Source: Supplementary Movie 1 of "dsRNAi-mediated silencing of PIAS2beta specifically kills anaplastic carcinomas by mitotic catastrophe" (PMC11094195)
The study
The authors use double-stranded RNA interference to lower one isoform of the SUMO ligase PIAS2 (PIAS2b) in human thyroid cancer and normal thyroid cells, and test what this does to growth, cell division and survival.

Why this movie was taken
To follow individual living cells over time after silencing. The file has two clips in sequence, each with a title: first CAL-62, a line from anaplastic thyroid cancer (ATC); then B-CPAP, a line from poorly differentiated thyroid cancer (PDTC) of papillary origin. In each clip the left panel is the control (ns-dsRNAi, no human target) and the right panel is PIAS2b-dsRNAi. Filming starts on day 2 after transfection. Red is SiR-DNA, a far-red live dye for DNA, brighter when chromosomes are condensed; grey is transmitted light. Each panel has its own clock (hours:minutes:seconds), and the two panels can differ slightly. The paper mentions 48 h time-lapses, so the clock may pass 24 h and restart; this is not certain. No scale is given.

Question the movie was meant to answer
Does lowering PIAS2b change how cells divide or survive, and do the two lines respond alike?

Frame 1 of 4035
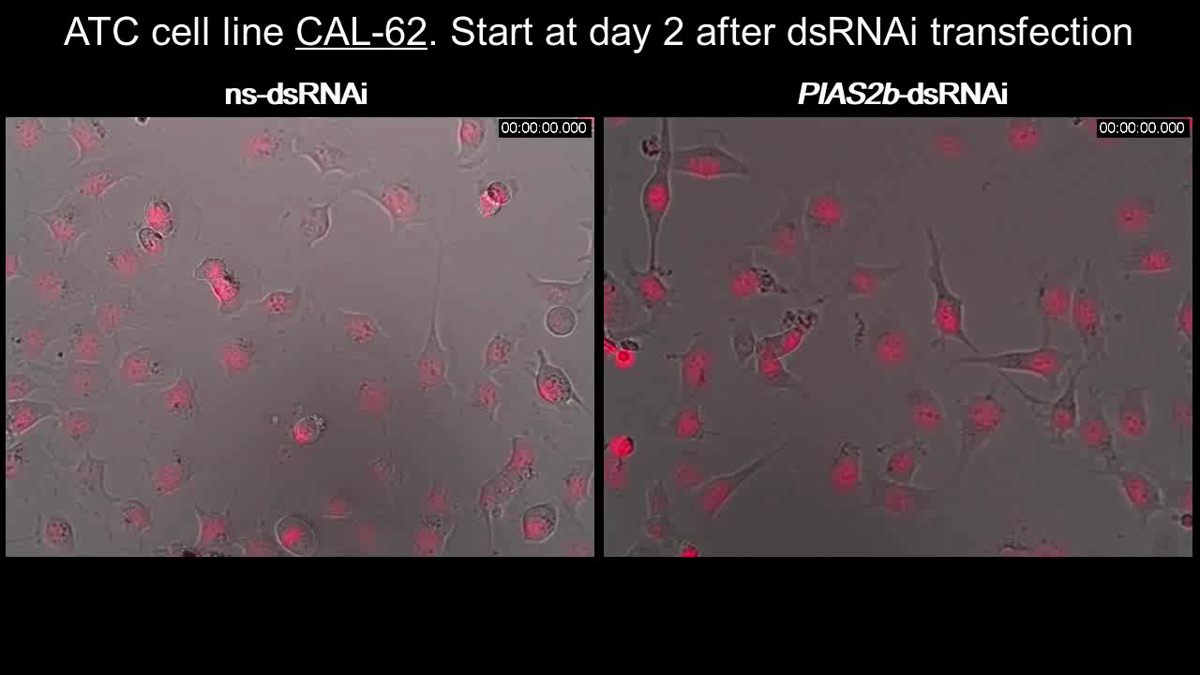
CAL-62 cells are anaplastic thyroid cancer cells that have lost most thyroid character and divide without normal restraint. In cycling cells generally, an attached interphase cell duplicates its DNA, rounds up, condenses its chromosomes, aligns them on a spindle, splits them and re-spreads as two daughters. PIAS2b is a SUMO ligase: it helps attach the small protein SUMO to target proteins, and in other systems SUMOylation supports chromosome segregation and spindle function. The experiment asks whether these cells can still complete division, and survive, with less PIAS2b. SiR-DNA will report this, because chromatin brightens as it compacts, in mitosis or in a dying nucleus.

At the start, two days after transfection, most cells in both cultures are alive and in interphase: they are attached and spread, with broad, moderately stained nuclei, many showing dark spots that are probably nucleoli. Several silenced cells are spindle-shaped with long processes, but such shapes are common in this kind of cancer line, and one frame cannot tie them to silencing. Each culture also has a few cells with compact, bright DNA, rounded in the control and at the edge of the silenced field. Whether these are dividing or dying needs time to tell. So far, silencing has caused no obvious mass arrest or death.

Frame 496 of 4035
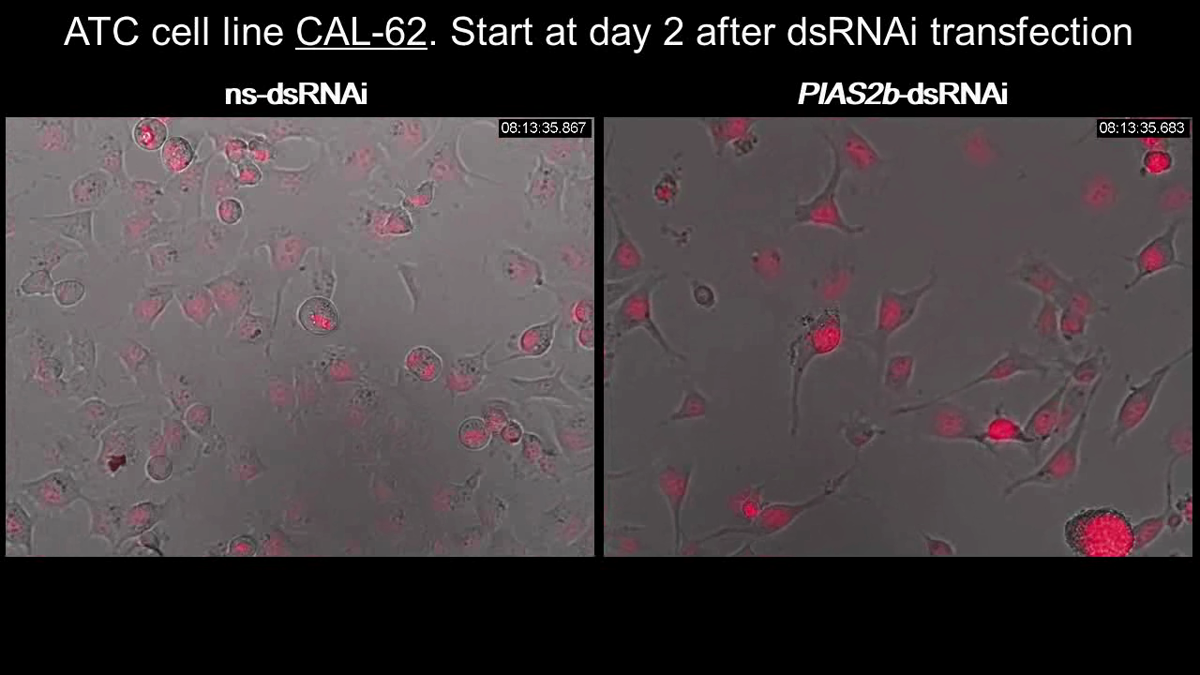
The control cells keep cycling. Over about eight hours, successive cells round up, compact their chromatin and appear as close rounded pairs, and several rounded cells with condensed DNA are present now, one with a bar like a metaphase plate.

PIAS2b-silenced cells divide too, and on a normal-looking schedule: at least five become close pairs before 7 h. One spindle-shaped cell retracts at 2:21, holds a plate at 2:51 and is two by 3:01; another has a plate at 5:22 and is two by 5:52. So PIAS2b loss, at the level reached here, does not stop alignment or separation in every cell.

Other silenced cells die without first rounding for mitosis. One spindle-shaped at 0:00 snaps back and blebs within 20 minutes, and its SiR-DNA-bright chromatin is compact by about 1:00; a spread cell does the same between 0:40 and 1:30. This fits apoptosis from interphase. A giant cell enters near 3:30. It carries one huge, coarse chromatin mass and extends processes at 6:02 to 6:42, so it is probably one polyploid cell rather than a clump. From 7:43 it blebs, with its chromatin contracted and about twice as bright as at 5 h, so it is probably dying.

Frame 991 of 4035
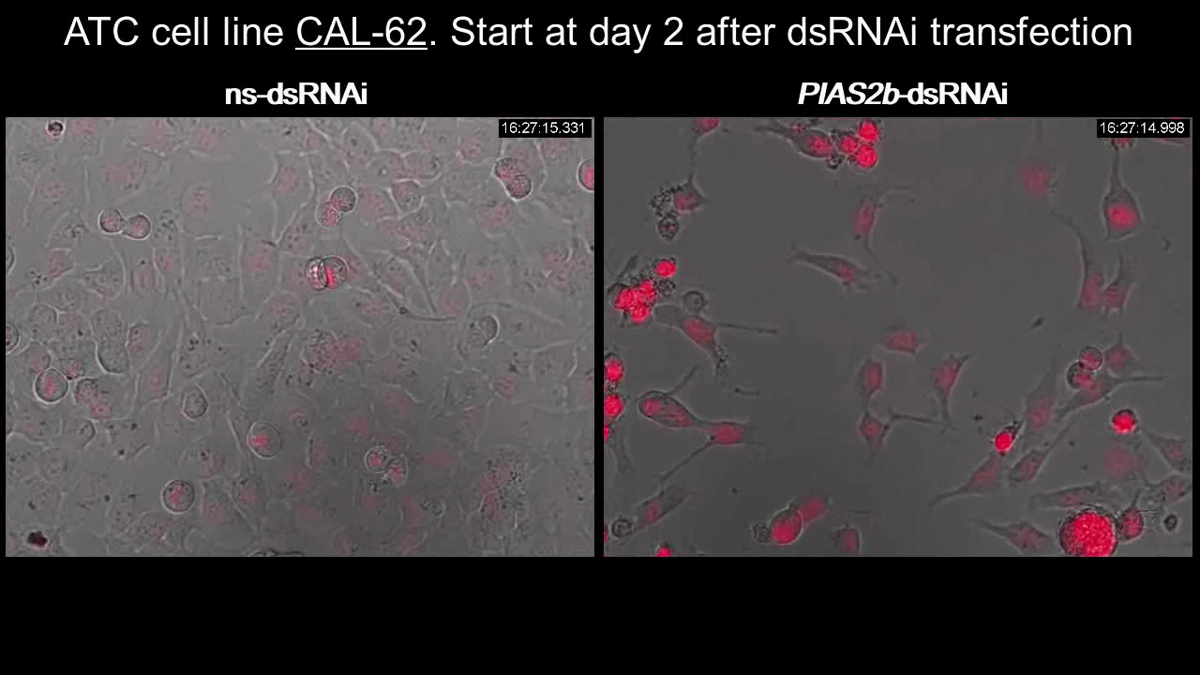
The two cultures now diverge: control cells keep multiplying, while death and faulty division gain ground among PIAS2b-silenced cells. The control population has filled in towards a continuous layer, and at 16:27 one cell shows two separated chromatin bars, as in late anaphase or telophase.

Silenced cells still enter mitosis, but not all finish it. One stays round from 9:24 and is a close pair only by 10:54. Another holds a plate at 11:45 and parts into two by 12:15, yet its daughters flow back together between 12:55 and 13:25 into one round cell, which then re-spreads. Cytokinesis has apparently failed, probably leaving one cell with doubled DNA.

Other silenced cells collapse from a spread state. A star-shaped cell contracts at 9:54 and is a blebbing ball of bright chromatin by 10:24, and a neighbour goes from an intact nucleus to bright fragments between 10:14 and 11:04, as in apoptosis. Such compact bodies rise from about six at the start to at least ten, while the control accumulates almost none. Some cling to motile cells and may have been carried there. The giant cell, smooth and intensely bright since its blebbing, never divides and is probably dead.

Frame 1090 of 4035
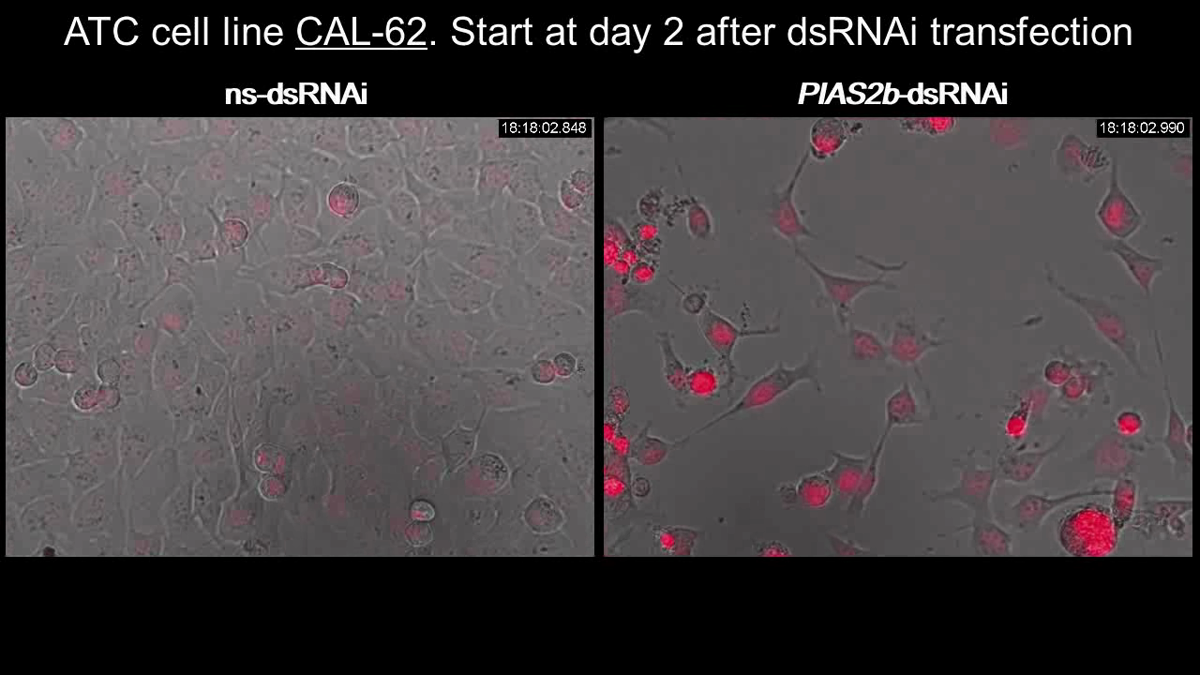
A silenced cell now dies about four hours after its division failed. It is the cell whose two daughters had flowed back together by 13:25. It is still spread at 16:27, contracts and blebs by 16:57, has brightening chromatin at 17:07, and by 17:27 its DNA is a smooth, intensely SiR-DNA-bright ball that stays that way to 18:18. Collapse within about 40 minutes, without a second rounding or plate, fits apoptosis, so the earlier failed cytokinesis is a plausible cause. This is death after a faulty mitosis rather than mitotic arrest, but it is one cell, and it touched two neighbours on the way. The cell lying over it re-spreads, so the injury is cell by cell. Two older compact bodies remain unchanged, which strengthens the case that they are dead. Other silenced cells still extend processes and move.

Control cells complete division: one holds a metaphase plate at 16:47, has two separated chromatin masses at 17:07 and is soon re-spreading. Yet a control pair at 16:27 appears to merge into one round cell by 16:47, which is still round at 18:18 with its chromatin to one side. Failed separation and prolonged rounding therefore also occur without PIAS2b loss.

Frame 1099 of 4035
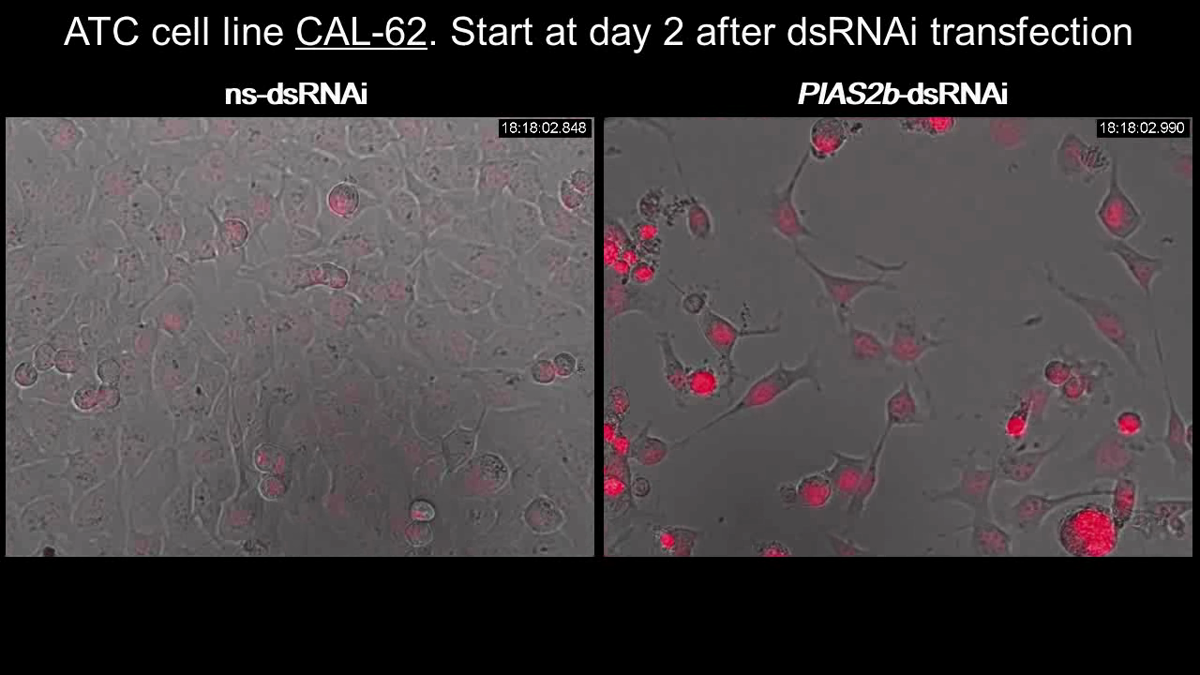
Neither culture has moved on: both clocks still read 18:18:02, so this is the same recorded moment held on screen, and every cell keeps its position, shape and chromatin state. The rounded control cells with condensed DNA, and the compact SiR-DNA-bright bodies and giant cell or clump in the PIAS2b-silenced culture, therefore cannot be called arrested or stable on the strength of this interval. The earlier reading stands unchanged: a nearly continuous, still dividing control layer beside a sparser silenced culture in which dead or dying cells sit among spread, living ones.

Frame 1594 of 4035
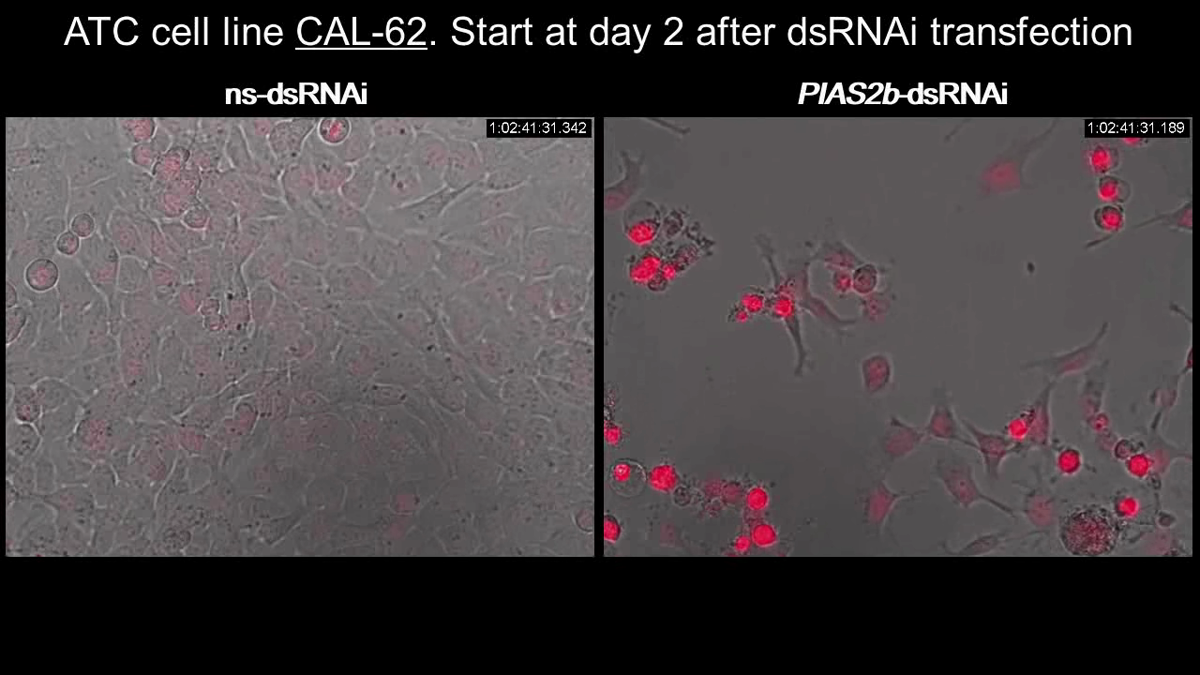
Mitosis itself is now followed by death in the PIAS2b-silenced culture. One cell rounds by 19:18, holds a plate from 19:28 to 19:58 and is two daughters by 20:08. Both stay round, bleb together at 21:09 and are compact, SiR-DNA-bright bodies by 21:39. They make up two of the row of three dense cells persisting at 26:41; the third rounded near 21:50, showed no plate and compacted from 24:51. Death of both sisters about an hour after separation suggests damage carried out of mitosis; in other cells, missegregated chromosomes can trigger apoptosis after division (PMC4506520).

Other silenced divisions succeed. One cell parts at 21:39 and its daughters have spread by 22:40; another parts by 25:51 and its daughters have spread by 26:31. At least six cells divide in this interval, yet gaps persist and compact bodies rise from about 14 to 19. The giant cell's chromatin fades from about 20 h and leaves a dark granular mass; neighbouring bodies stay bright, so bleaching is unlikely and its DNA is probably being degraded or lost. The control layer is nearly continuous and still dividing, with fewer rounded cells at 26:41. The clock counts days rather than restarting at 24 h.

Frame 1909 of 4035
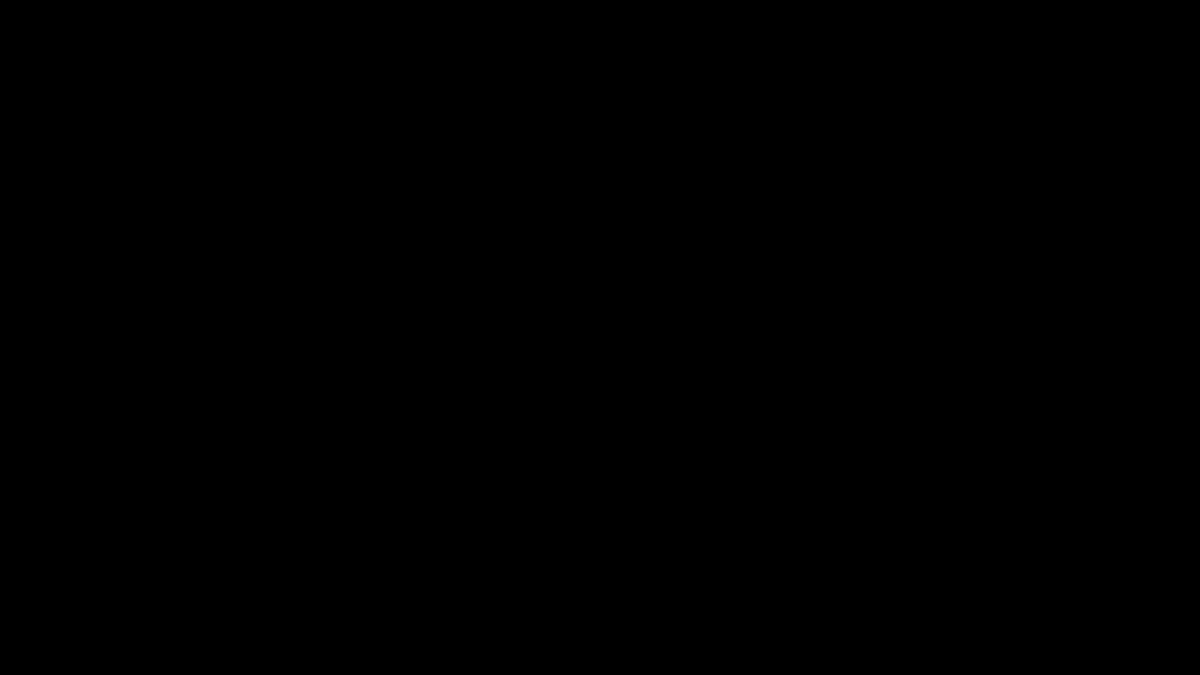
Both cultures are still dividing at the end, but only the control fills its field. Control cells with chromatin bars round up from 27:31 onward, and by 31:03 many are round at once, one with two separated chromatin masses as in late anaphase or telophase. Earlier rounded cells give way to spread ones, so mitosis is turning over rather than stalling.

PIAS2b-silenced survivors also complete divisions. One rounds at 29:43 and is a pair by 30:03; a large cell with a plate at 30:13 is two by 30:33; a third rounds by 31:23, holds a plate at 31:34 and is a pair by 31:44. Two more are round in the last picture. So lasting PIAS2b loss has not removed the ability to divide, although each survivor's degree of silencing is unknown. The new cells do not refill the gaps, and whether these late daughters survive cannot be seen. The row of three compact bodies stays unchanged and the giant remnant shows no recovery, so both are almost certainly dead. Continued loss, rather than absence of mitosis, probably keeps this culture sparse.

The view is now black, so the fate of the last rounded cells is unknown.

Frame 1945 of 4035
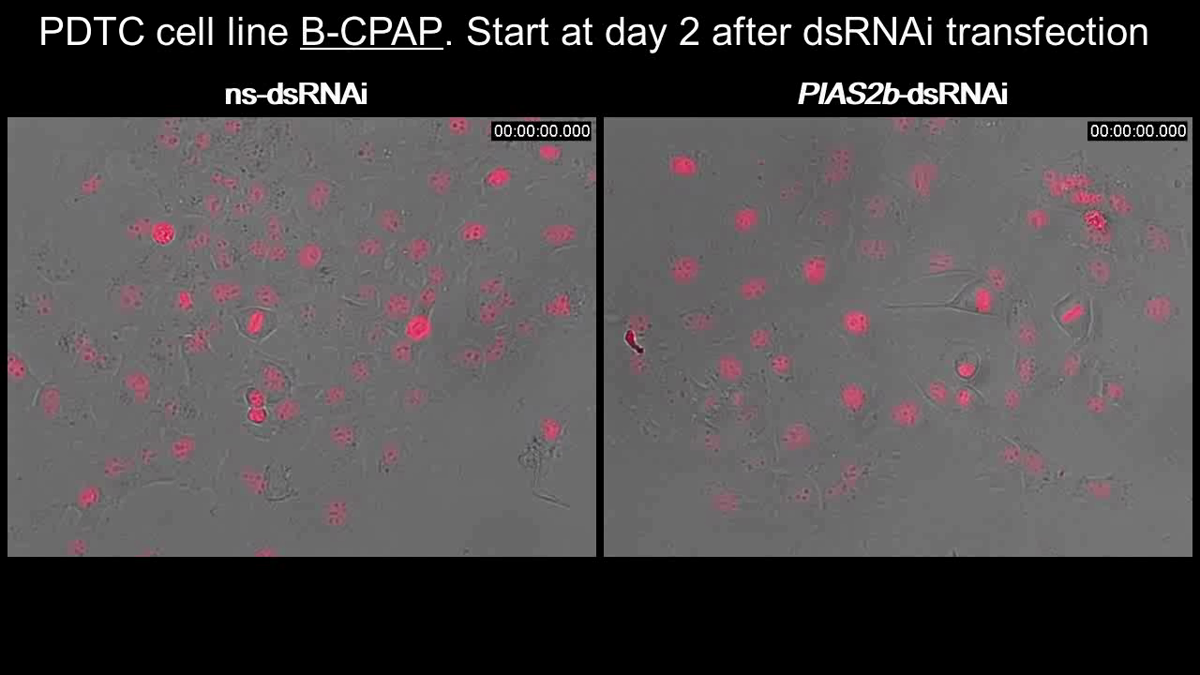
The system is now a different one: B-CPAP, a poorly differentiated thyroid cancer line of papillary origin, starting again at 00:00 on day 2 after transfection. It tests whether the losses in silenced CAL-62 cells reflect a general need for PIAS2b or something particular to the anaplastic line.

Both cultures begin mostly in interphase, with flat nuclei carrying dark spots, probably nucleoli. Both are also dividing. Among control cells, one holds a bar of condensed chromatin like a metaphase plate, and a close rounded pair nearby probably consists of new daughters. Among PIAS2b-silenced cells, one rounded cell also has a clear plate, so two days of silencing has not prevented mitotic entry or chromosome alignment in every cell. Another is round with compact DNA, its fate undecided.

A tight group of small nuclei in the silenced culture could be crowded cells or one multinucleated cell. The silenced field is slightly sparser, but a single frame cannot attribute that to PIAS2b loss.

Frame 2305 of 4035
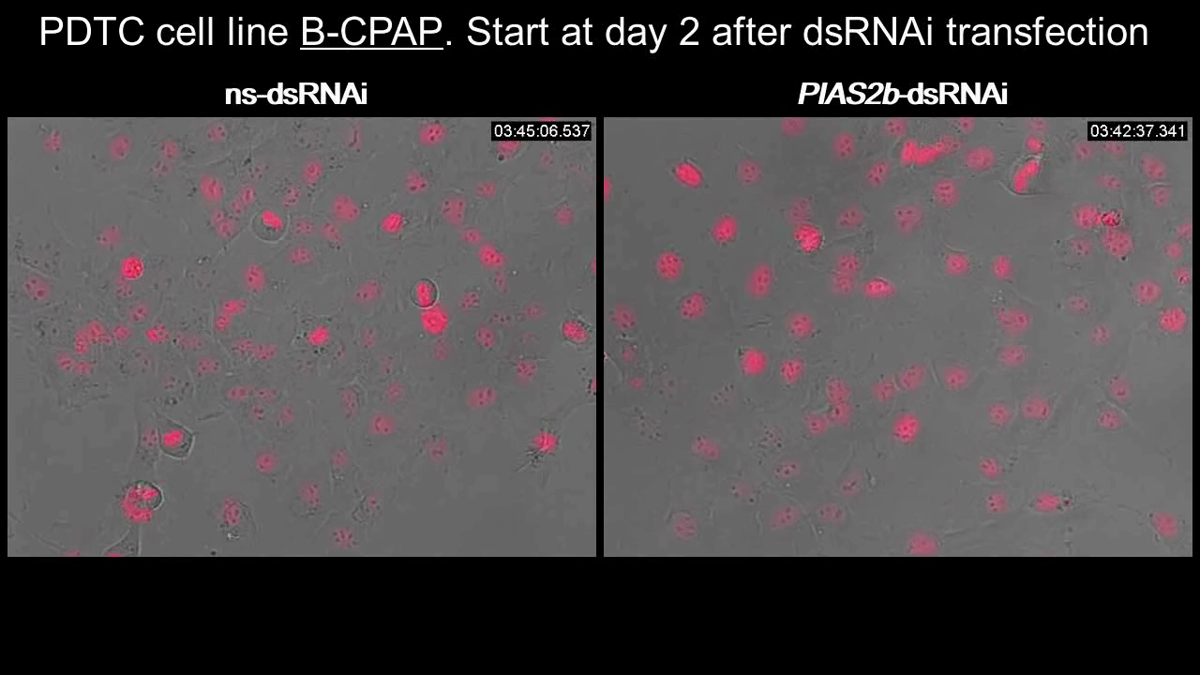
PIAS2b-silenced B-CPAP cells are completing mitosis frequently and within a normal-looking time. The plate seen at the start has become two chromatin masses by 0:06. One cell still flat at 0:00 has rounded with two separated masses by 0:31, and lies as two re-spreading daughters by 1:16; its spindle assembled and its chromosomes separated within about half an hour. At least six silenced cells become pairs by 3:10, and most of the daughters flatten. Control cells turn over similarly: the starting plate gives way to a close pair by about 0:30.

Not every silenced cell is clearly well. One rounds with bright chromatin at 2:19, shows no clear plate, and from 2:51 shrinks and blebs; at 3:42 it is still a single coarse, SiR-DNA-bright mass. It may be dying or have left mitosis without dividing. The control also holds a lobed, bright nucleus or clump, so this form alone does not indicate PIAS2b loss. No widespread death is apparent, although two silenced CAL-62 cells had already died within their first 90 minutes.

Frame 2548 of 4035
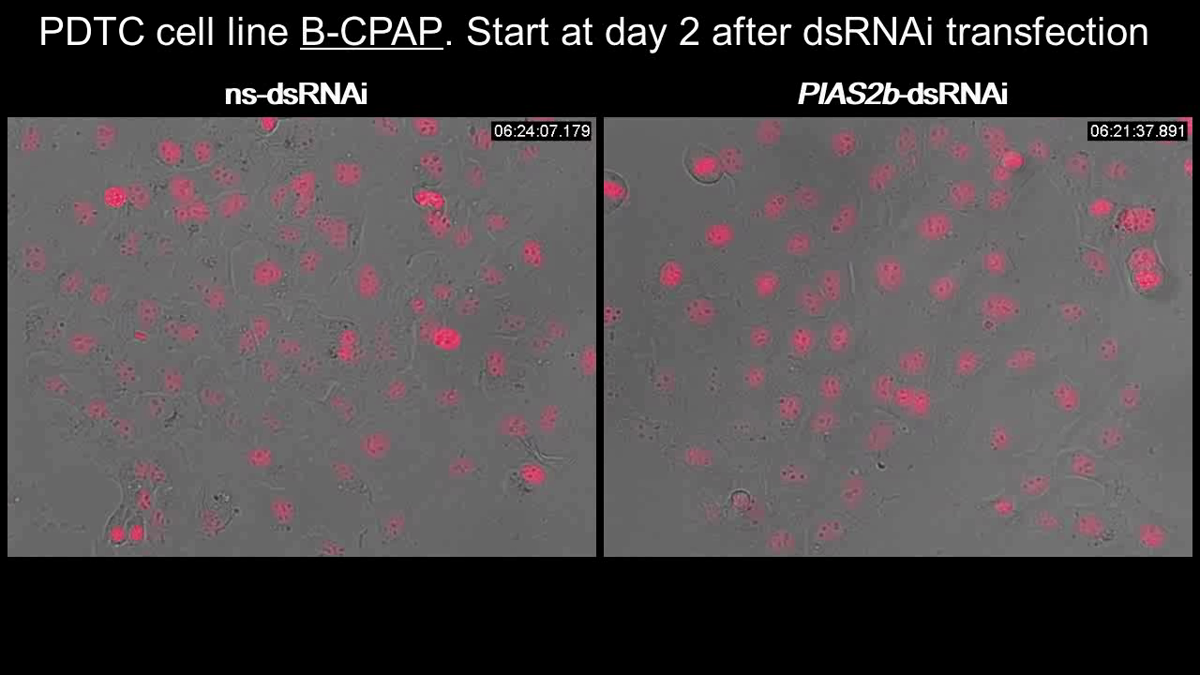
PIAS2b-silenced B-CPAP cells keep dividing, at a pace like the control. One silenced cell with a flat, SiR-DNA-bright nucleus at 3:42 has a plate by 4:01 and two chromatin masses by 4:14, and its daughters are re-spreading by 5:05. A second, bright but still flat at 5:05, has rounded with a compact bar by 5:30 and is a pair by 5:43; two more pair by then. Bright, flat nuclei before rounding probably reflect replicated DNA and early compaction, so brightness alone need not mean damage. The control does the same: a rounded cell at 5:58 is a close pair by 6:24.

The blebbed silenced cell stays granular, is a compact ball by 5:05, then leaves only scattered specks; it probably died by apoptosis, perhaps after failed mitosis. Another silenced cell, formed where a fresh daughter overlapped a neighbour, stays round with a large, coarse chromatin mass for over an hour. It parts into two big masses at 5:37 that remain in contact, so its division is slow and perhaps abnormal. A control cell also stays round from 4:16 to 5:33. Losses so far look sporadic, unlike the accumulation in silenced CAL-62.

